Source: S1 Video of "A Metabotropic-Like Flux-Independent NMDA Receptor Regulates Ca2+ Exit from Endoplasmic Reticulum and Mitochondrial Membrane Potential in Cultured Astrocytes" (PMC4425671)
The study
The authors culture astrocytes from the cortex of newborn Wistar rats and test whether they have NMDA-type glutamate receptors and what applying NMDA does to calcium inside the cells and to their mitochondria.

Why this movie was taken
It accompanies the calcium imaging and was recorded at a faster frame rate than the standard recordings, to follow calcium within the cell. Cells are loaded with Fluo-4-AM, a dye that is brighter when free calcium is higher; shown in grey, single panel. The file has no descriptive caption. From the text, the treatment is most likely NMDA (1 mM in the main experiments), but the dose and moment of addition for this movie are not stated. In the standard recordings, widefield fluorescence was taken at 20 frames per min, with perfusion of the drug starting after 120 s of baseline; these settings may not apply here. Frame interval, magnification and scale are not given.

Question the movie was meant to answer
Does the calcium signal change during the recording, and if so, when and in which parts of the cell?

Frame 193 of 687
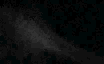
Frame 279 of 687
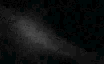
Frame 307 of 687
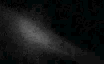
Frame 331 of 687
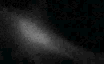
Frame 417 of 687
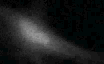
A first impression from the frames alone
The main calcium rise travels along the cell in order instead of starting everywhere together. Seen: Fluo-4 first accelerates at the end away from the taper (about frames 224-243), then in the body (about 256-272), and last in the far taper (about 300). In the contact sheets the body is clearly bright by frames 295-307 while the taper is still faint, and the taper fills in by 353-373. My earlier readings put half-rise at about frame 280 at the leading end and about 325 in the far taper. Final fold changes at the two ends are similar, so amplitude does not explain the lag. The upturn is steep in the taper, where passive diffusion should have blurred it. Known: astrocytes carry regenerative IP3/ER calcium waves, while bath-applied agonist acting on evenly distributed channels should raise calcium nearly together. Inference: the agonist response may include a propagated, store-dependent component, or a signal entering from a process or neighbour outside the field. Slow arrival of drug along the cell remains possible. The frame interval and scale are missing, so no speed can be given.

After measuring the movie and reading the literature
Calcium rises from one cell end, not centre
In the one astrocyte filmed, calcium reached half its rise first at one end, then in the body and last in the opposite taper, although all parts reached their peak at about the same time; the paper describes the same movie as calcium spreading from the centre to the edges.

What could not be tested comes first. This is one cell, one event and one movie. There is no second recording, no blocker, no vehicle, no flow direction, no frame interval and no scale, so neither mechanism nor speed can be tested. The test for a front moving with a fixed delay came out against it.

Seen: in 1 of 1 astrocyte the Fluo-4 signal reaches half its rise first at the upper-left end (about frame 275-280), then in the body (about 302), then in the far taper (about 328). The order survives four baseline choices, odd and even frames, and separate flanks of the cell, and its slope is about seven times the largest of 2000 simulated simultaneous rises. The two ends are equally dim, so brightness does not cause the difference. Removing body glare widens it; drift is under a pixel and simulated compression does not make an end-to-end order.

Several results narrow the first reader's claim. The order of first upturn depends on which baseline is used and disappears with an early one, because a slow ramp is already under way. The lag between ends closes from about 100 frames at 10% to 4 at 90% of the rise, and the decay shows no order. So the safe statement is 'half-rise is staggered from end to end and the parts then peak together'; 'travels' is a reading of it.

The likeliest reading is release from internal stores that begins at, or comes in through, one end and recruits the rest. Its support is indirect: across hundreds of other cells the paper finds the response kept with MK-801 or without external calcium, and much reduced by Xestospongin C. Differences in local sensitivity under one slow stimulus are a serious rival, since they too give a common peak. Slow arrival of drug or of acid medium, which the authors disclosed later, cannot be excluded, because the lag runs close to the cell axis and flow direction is unknown.

The paper uses this movie as evidence that calcium diffuses from centre to edges. That fits the taper side, but on the upper-left side the edge leads the centre. Its plotted data are whole-soma averages and stills, which cannot show the order.

Process-first calcium reaching the soma later is known in living mouse brain. What is left as new is small: a measured direction for this one cell that differs from the authors' description.

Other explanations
(a) Regional differences in sensitivity, store content or kinetics under one shared slow stimulus, about 30%. For: the lag shrinks to 4 frames at 90% and peaks coincide. Against: the order is smooth along the axis, including within the bright body (297 to 307). An instantaneous readout of one shared signal is disfavoured: with body at 0.5 on the rise NW2 is 0.62 and taper 0.21, on decay 0.49 and 0.52; the noisier tips are 0.45 and 0.39 on decay. Slow local kinetics are not excluded.
(b) Drug, or the acid that comes with it (1 mM NMDA reaches pH near 6), arriving across the cell, about 12%. For: flow direction and frame interval unknown; plane direction of half-rise (28 degrees) lies close to the cell axis, so flow and axis cannot be separated. Against: a simple delay should be similar at all levels, and it is not.
(c) Passive spread from the centre, as the paper says, about 4%. For: half-rise does correlate 0.48 with distance from the body, and taper and south foot (313) follow the body (301). Against: NW end (275) and left edge (291) lead it, and the taper rises more steeply.
(d) Artefact, about 4%. Simulated simultaneous rises through MPEG-1 gave half-rises 301-305 at q 4 and 8 across the six regions, with no end-to-end order; at q 14 and 24 errors reached about 18 frames (NW tip 321, taper end 313 at q 24), opposite in direction or unordered. The codec setting of the real file is unknown. Drift and glare do not explain it.

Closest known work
Nearest: PMC4425671 (source, passages opened). Same movie; says centre to edges, unmeasured. Left as new: only the measured end-to-end half-rise order in that 1 cell.
PMC10278990 (passages opened): wide line-scan in mouse astrocytes during locomotion, calcium starts in distal processes and then reaches the soma. Same: process-first order by line-scan. Differs: in vivo, locomotion, no passage to an opposite end.
PMC11089000 (passages opened): distal-to-soma propagation in hippocampal astrocytes in vivo, conditional on arousal; same order, other setting.
PMC6321296 (passages opened): the authors' review; acid NMDA (1 mM, pH 6.0) responses sensitive to APV, KYNA, XesC and ryanodine; the passages returned give no intracellular direction.
PMC11985530 (passages opened): review of astrocyte calcium-wave models that cites glutamate-induced waves in culture.
PMC6101410 (opened): correction.
PMC5640625 (abstract only): waves between cultured astrocytes.
Older work on intracellular waves in cultured astrocytes is background knowledge, not opened.

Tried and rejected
Fixed-delay travelling front: rejected, lag falls from 98 to 4 frames between 10% and 90% rise. Shifted single waveform: fits the middle bins better than a two-waveform mix, worse at both ends where noise is similar, so undecided. Onset (10%) order: withdrawn as a firm claim, baseline-dependent. Decay order: none. Centre-out: correlation 0.48, but wrong sign on the NW side. Maximum-rate frames: move later along the axis overall but with scatter, 251-343. First drift run failed, redone. No speed is given because interval and scale are absent.

